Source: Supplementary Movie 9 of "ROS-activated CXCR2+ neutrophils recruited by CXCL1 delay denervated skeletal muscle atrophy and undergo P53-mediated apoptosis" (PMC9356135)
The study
The authors cut the sciatic nerve on one side in mice, which denervates the gastrocnemius (calf) muscle without injuring it directly, and study neutrophils and blood vessels in that muscle over the following 14 days.

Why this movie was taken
It is the 0 h time point (label "Den-0h") of a series on the muscle's blood vessels. The exposed gastrocnemius of a living mouse under isoflurane was filmed by spinning-disk confocal microscopy; the mouse is probably wild-type C57BL/6, but this is not stated for this movie. Green is FITC-albumin, a fluorescent protein tracer given intravenously to assess vessel patency and permeability. Only green is seen in the frames supplied. Single panel. The paper says blood vessels and muscle fibres are seen in such images, but nothing is marked here. Scale bar 10 µm. 59 frames; frame interval and duration not stated. It is unclear whether 0 h means just before or just after nerve cutting.

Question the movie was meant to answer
At this time point, how is the albumin tracer distributed inside and outside the muscle's blood vessels, and does its signal move or change?

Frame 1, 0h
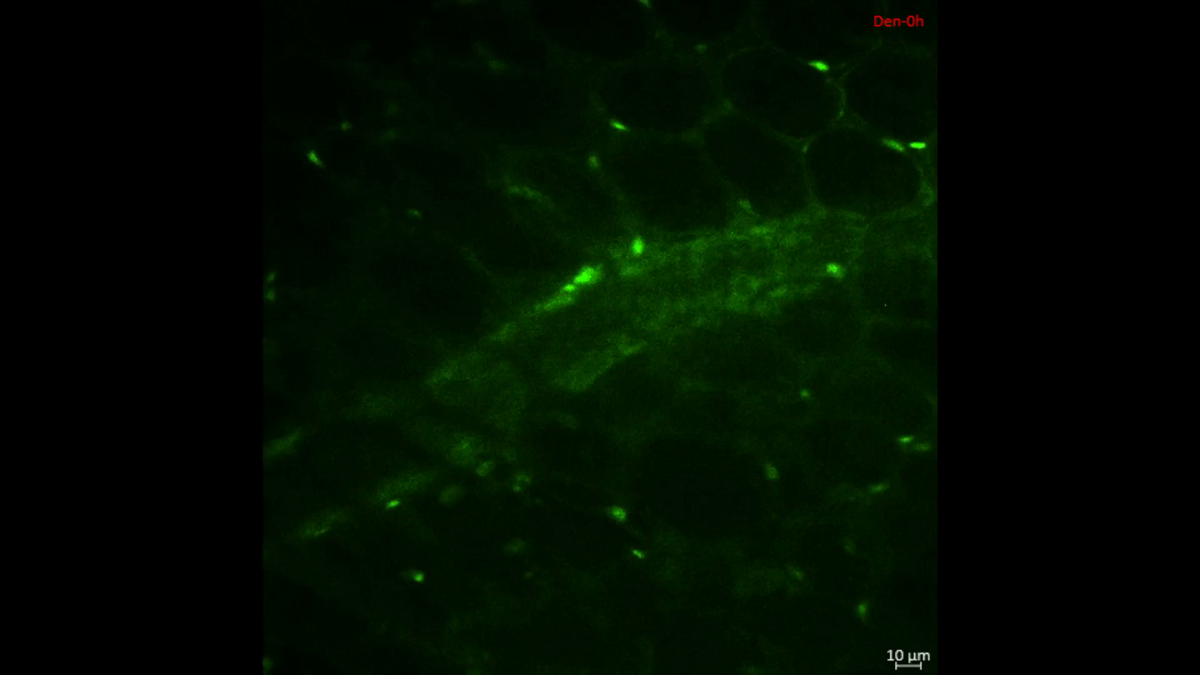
Gastrocnemius muscle is built from tightly packed fibres, fed by capillaries that run mostly alongside them in the thin endomysium and drain into wider venules between fibre groups. Albumin is normally held back by the continuous endothelium and crosses only slowly into the interstitium, so FITC-albumin marks plasma in the lumens, and tracer outside them can report leak. Cutting the sciatic nerve silences the fibres and also removes sympathetic input to the vessels without wounding the muscle; the series asks whether the vessels then change in patency or permeability, and this movie gives the starting point.

At this moment the strongest tracer signal sits in small spots and short streaks, several micrometres wide, at the edges and corners of fibres, as expected for plasma-filled capillaries cut across or obliquely. The fibres, about 40–50 µm across, exclude albumin and appear as dark polygons, so their membranes seem intact. A dimmer, streaked band about 30 µm wide lies between fibre groups. It is probably a venule cut lengthwise, its plasma signal diluted and shaded by red cells, which exclude albumin; a perimysial septum is the alternative. A brighter segment hugs its edge. Faint signal outlining some fibres could be interstitial albumin, blur from other depths or autofluorescence. One frame cannot show flow or leak.

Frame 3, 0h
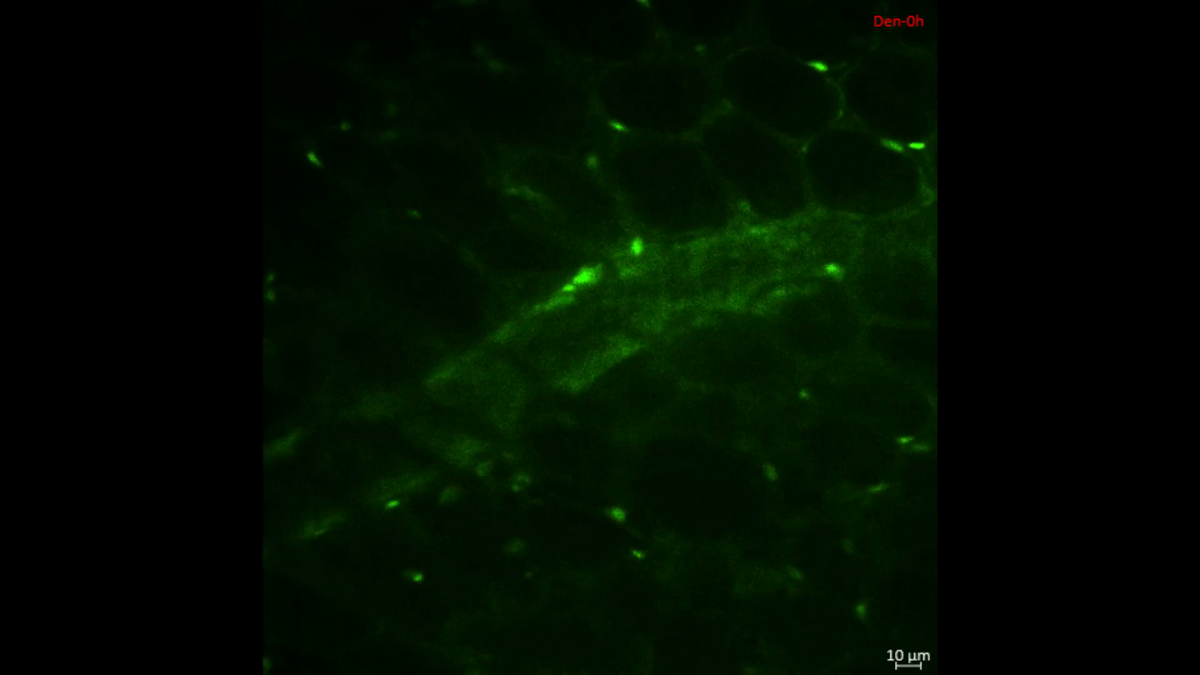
The capillaries keep their albumin over this short interval: the bright profiles at the fibre corners hold their brightness, with no halo spreading from any of them, and the fibres remain dark. So there is no sign of a sudden leak. The whole muscle shifts rigidly by about 0.4 µm, probably with breathing. Steady filling does not prove flow in the capillaries, since stagnant plasma would also stay bright.

The broad band between the fibre groups is what changes. Its streaks rearrange within fixed edges: a ring-like detail near the lower margin is veiled, and the elongated patch beside the rounded fibre gains roughly a tenth in signal. From one frame to the next, the pattern in its middle and lower part matches best when moved some 40 µm along the band toward its tapering end, about a hundred times farther than the tissue shift. Blood moving along a venule would do this, red cells displacing and shading the plasma as they pass. Two frame steps are little evidence, so a folded septum shifting in depth is not yet excluded.

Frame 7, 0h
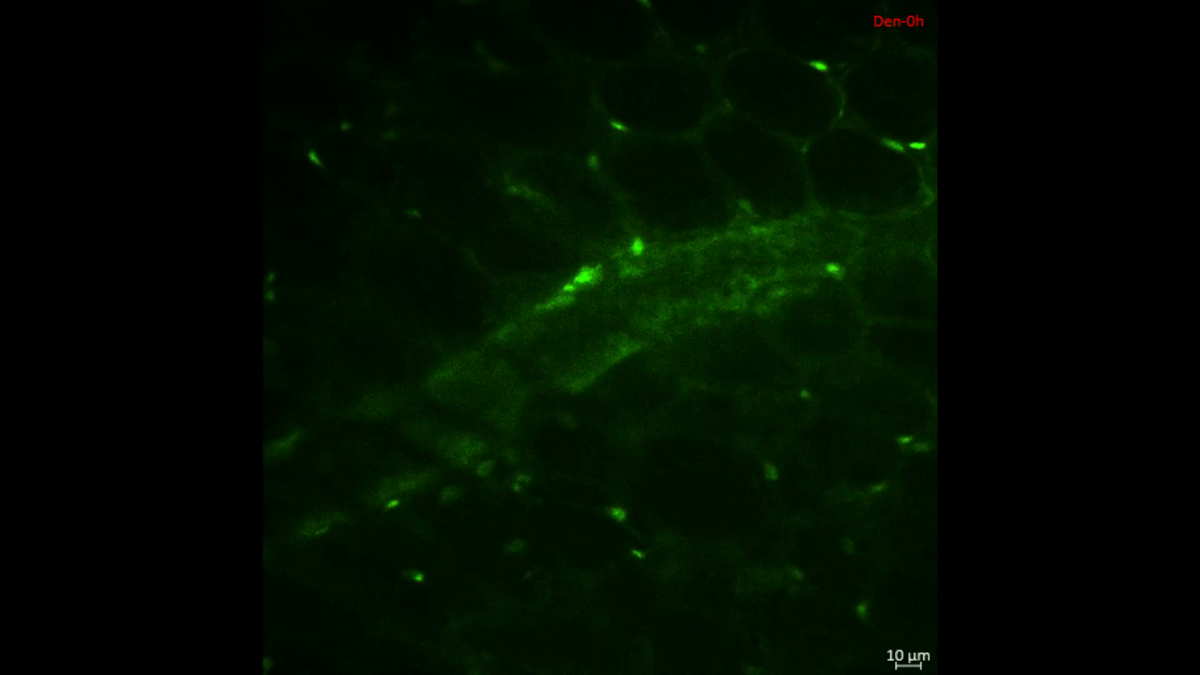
The capillaries still hold their albumin. Their profiles at the fibre corners keep their brightness, the fibres between them stay dark, and no tracer front spreads into the endomysium, so the interval adds no sign of new leak.

The broad band changes again while the tissue round it does not. Its middle dims by about a tenth, as if blood richer in red cells and poorer in labelled plasma were passing, and its streaks again match best when moved along the axis toward the tapering end. The ring-like detail near the lower edge becomes visible again at the same place. A feature that returns to its exact position is probably fixed relief of the vessel wall, such as an endothelial cell bulging round its nucleus, seen or veiled according to the plasma and cells in front of it. Tissue movement of only a few tenths of a micrometre could change focus slightly, but would not carry streaks along the band. This favours a blood-filled venule over a septum.

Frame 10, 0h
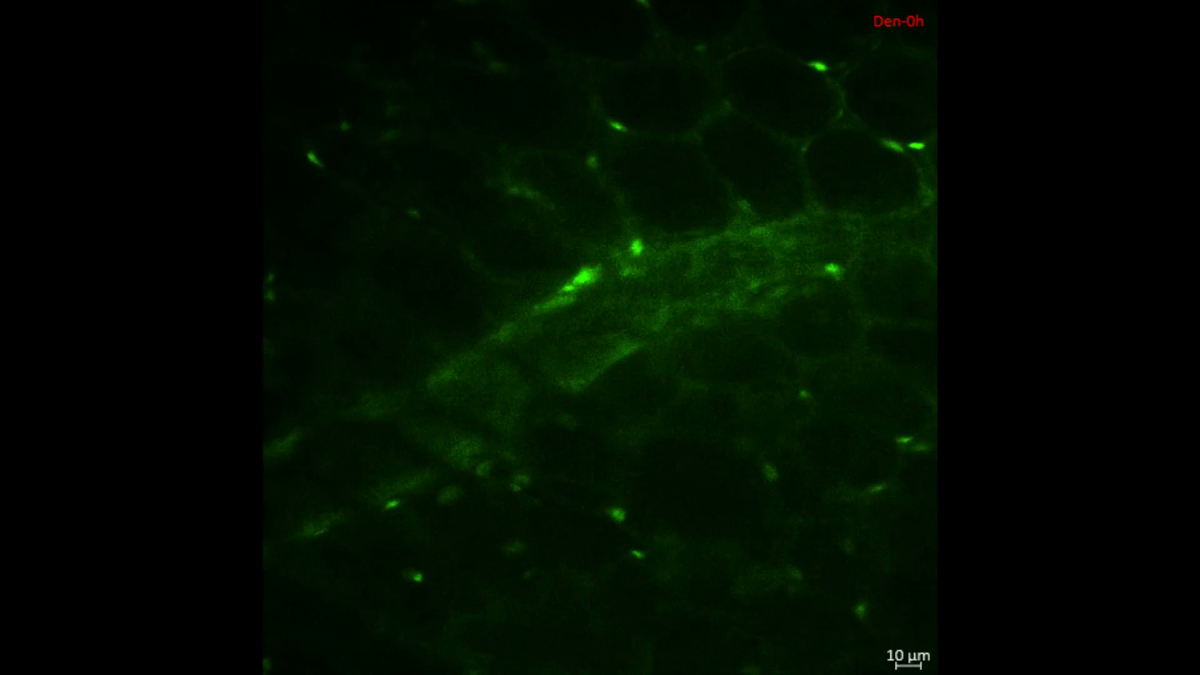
The capillaries continue to hold albumin at the fibre corners, with no spreading halo, and the muscle fibres still exclude it, so this interval again gives no sign of new leak or of a capillary losing its plasma. The muscle moves as a block by about 0.3 µm.

In the broad band, probably a venule, labelled plasma is unevenly distributed along the length. The lower side at the far end, next to the bright profile, dims by roughly 8%, and the ring-like detail there blurs, while a thin stretch along the upper side of the tapering end brightens slightly. In the core and lower side the streaks still match best when moved toward the tapering end. Blood with changing proportions of plasma and red cells running past fixed walls explains an opposite change at the two ends; a focus shift would more likely affect both ends together. Albumin leaking out would not dim one end. The rounded fibre below keeps its outline and need not have changed shape.

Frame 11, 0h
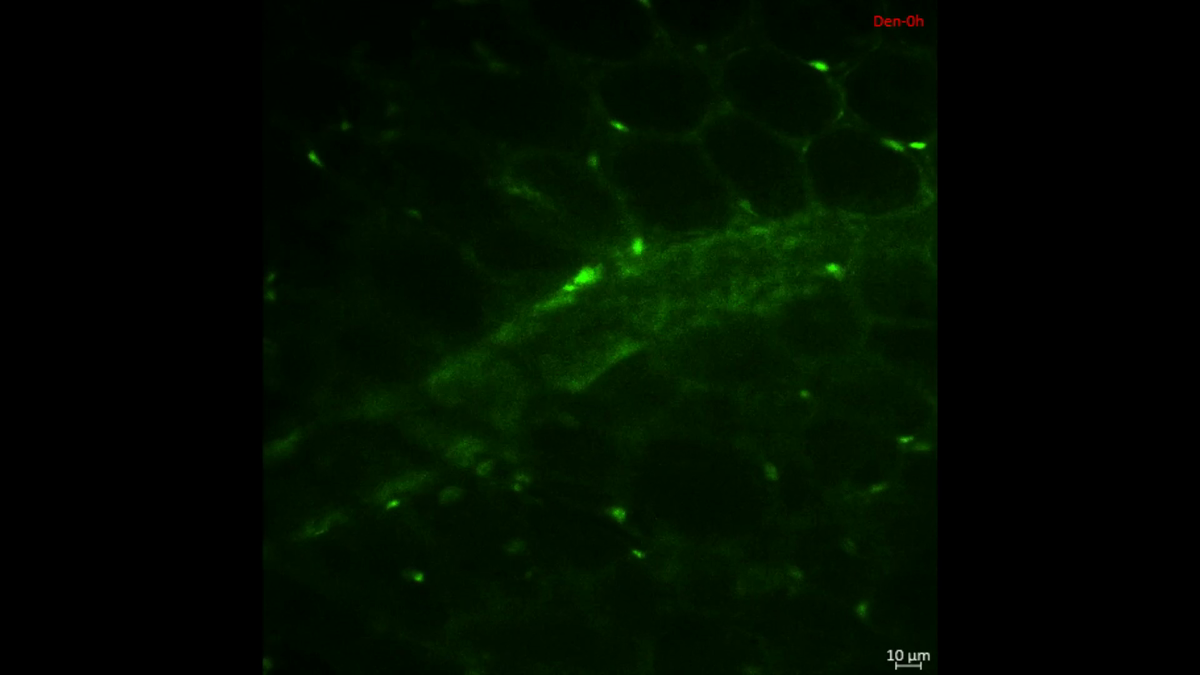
The capillaries still retain their albumin and the fibres still exclude it, with no halo or advancing tracer front in the tissue, so the baseline barrier looks unchanged over this interval. The capillary profiles shift together by about 0.3 µm, keeping their spacing. Such a shared shift means the muscle moved as a block, probably with breathing.

Within the probable venule, the contrast between its ends grows. The tapering end gains a brighter upper margin, while the streaks of the lower side, nearer the far end, become dimmer and merge. This fits a plasma-rich stretch lying downstream of blood that carries more red cells, although one frame step gives no clear direction here.

Where two fibres meet the vessel's upper edge, a small wedge shows a thin tail. It could be a capillary joining the vessel, albumin in the interstitial corner or a resident cell that has taken up tracer. Its brightness does not change, so a new leak is unlikely.

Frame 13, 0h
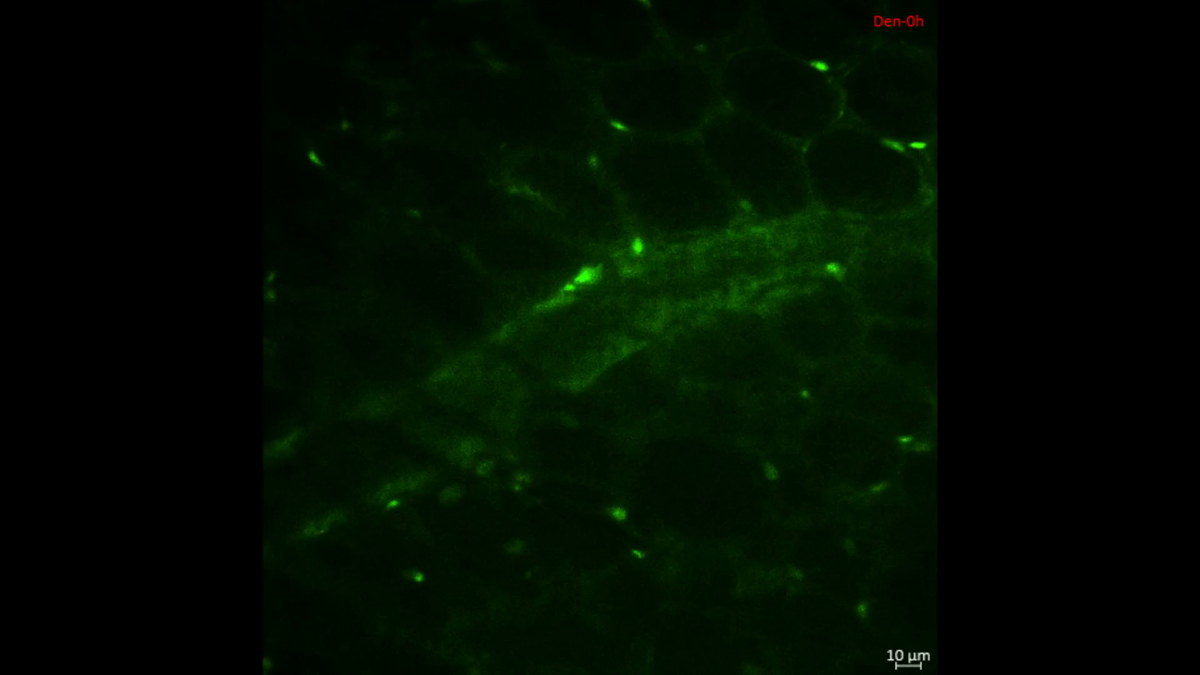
The capillaries keep their albumin and the fibres still exclude it, so the baseline barrier again shows no new leak. Profiles at the fibre corners stay in place at similar brightness, without halos, and the muscle barely moves.

The probable venule is anything but still. Its bright downstream stretch passes on: the outer part of the tapering end loses about 14% of its signal in two frame steps. Upstream, the streaks in the core and lower side match strongly when moved about 33 µm per frame toward the tapering end. Since the capillaries shift by less than 0.1 µm, tissue motion cannot account for this. Flowing blood does, with red cells displacing and shading the labelled plasma.

The vessel also separates into two brighter sides and a darker lane, with long, nearly parallel streaks reaching toward the bright profile at its far end. A core crowded with red cells between plasma-rich margins would look like this. The wedge at the upper edge loses its tail but keeps its brightness, so it is probably a fixed structure.

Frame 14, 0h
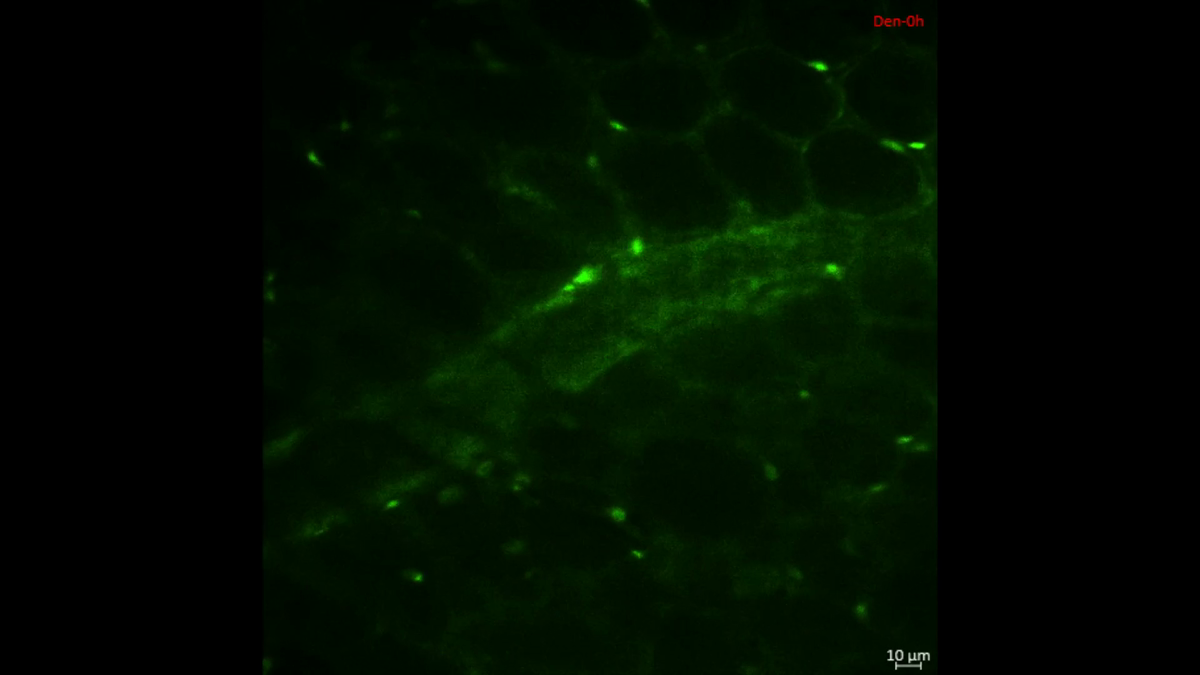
The capillaries keep their albumin and the fibres still exclude it, so the endothelial barrier shows no new leak. The bright profiles move together by about 0.3 µm, again pointing to the whole muscle shifting slightly, and the endomysial outlines soften a little as it does.

Inside the probable venule the detail becomes crisper instead: the upper border against the fibres tightens into a nearly continuous strand, and the lower streaks separate more clearly. That the vessel sharpens while the fibres' outlines soften argues against a shared change of depth, and fits a new mixture of plasma and red cells in the lumen. The elongated patch beside the rounded fibre has a blunt, well-defined end. Its straight lower edge is probably vessel wall, with labelled plasma lying against it.

The pattern changes too much across this single step for its direction to be followed, so the interval adds little to the evidence for flow.

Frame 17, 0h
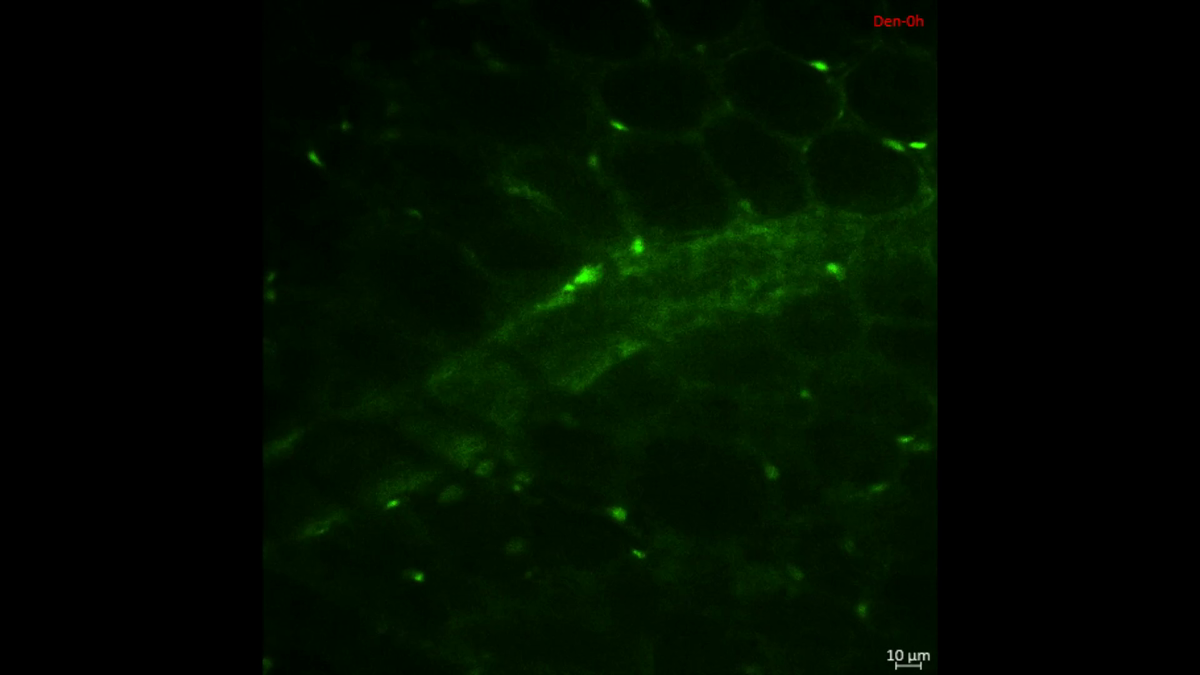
The capillaries keep their albumin and the fibres still exclude it, so the barrier shows no new leak. Profiles at the fibre corners shift together by about 0.3 µm, as expected if the whole muscle moves slightly.

The probable venule keeps exchanging its contents. The long parallel streaks along its lower side break into short patches, and the dark lane between its sides becomes less distinct. In the core and lower side the pattern again fits movement toward the tapering end rather than away from it. The tapering end stays dim, so plasma-poor blood probably occupies it.

The elongated patch beside the rounded fibre loses its blunt end and keeps a small brighter spot at its opposite tip, with no overall loss of signal. Plasma redistributed along a fixed wall would do this. Tracer escaping into tissue should instead have spread beyond the straight edge, which stays sharp. No capillary profile empties or refills, so flow is suggested in the broad vessel only.

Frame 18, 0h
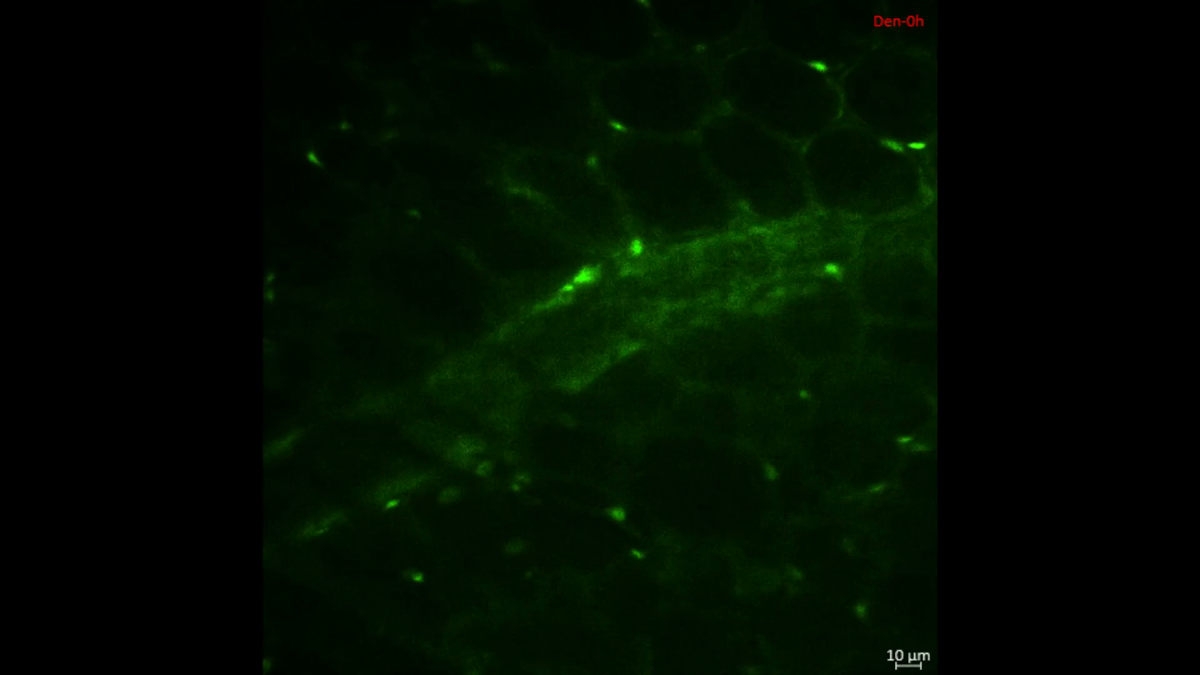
Labelled plasma now enters the probable venule at its far end: signal rises along the upper side there and the whole vessel gains about 4% in one frame step, while its tapering end dims further by nearly a tenth. The streaks in the core and lower side match strongly when moved about 50 µm toward the tapering end. So a plasma-rich stretch of blood is arriving from the far end, behind blood richer in red cells, and the vessel is evidently patent and carrying flow.

The capillaries keep their albumin and the fibres still exclude it, so this interval adds no sign of leak. The muscle shifts as a block by about 0.4 µm, and the endomysial outlines soften slightly while the vessel's upper border tightens; a shared depth change would not brighten one end of the vessel and dim the other.

The small spot at the upper edge, where two fibres meet the vessel, keeps its place and brightness, giving no support to a migrating cell.

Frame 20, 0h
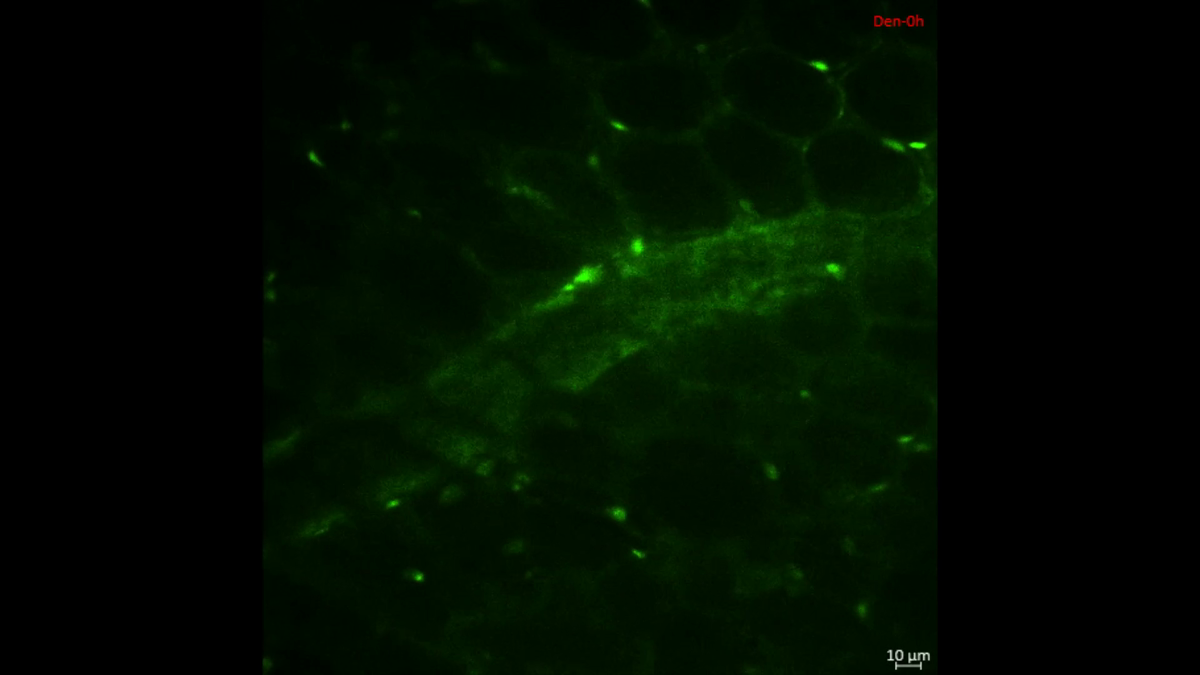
The plasma-rich stretch advances down the probable venule. Its upper side is now brightest from the far end to beyond the middle, where signal rises by about 6%, yet the tapering end remains dim. Along the upper wall the pattern moves only about 17 µm per frame, slower than the 40 µm or so typical of the core and lower side in earlier steps. Slower flow near a wall is what laminar flow predicts, though a separate stream from a side branch is possible.

The capillaries keep their albumin and the fibres still exclude it, so the barrier shows no new leak; the added signal stays within the vessel's borders. The muscle moves as one block by about 0.4 µm.

The small spot at the vessel's upper edge is a distinct oval, a few micrometres across, on a short stalk. A capillary joining the vessel would look like this, as would a resident cell holding tracer.

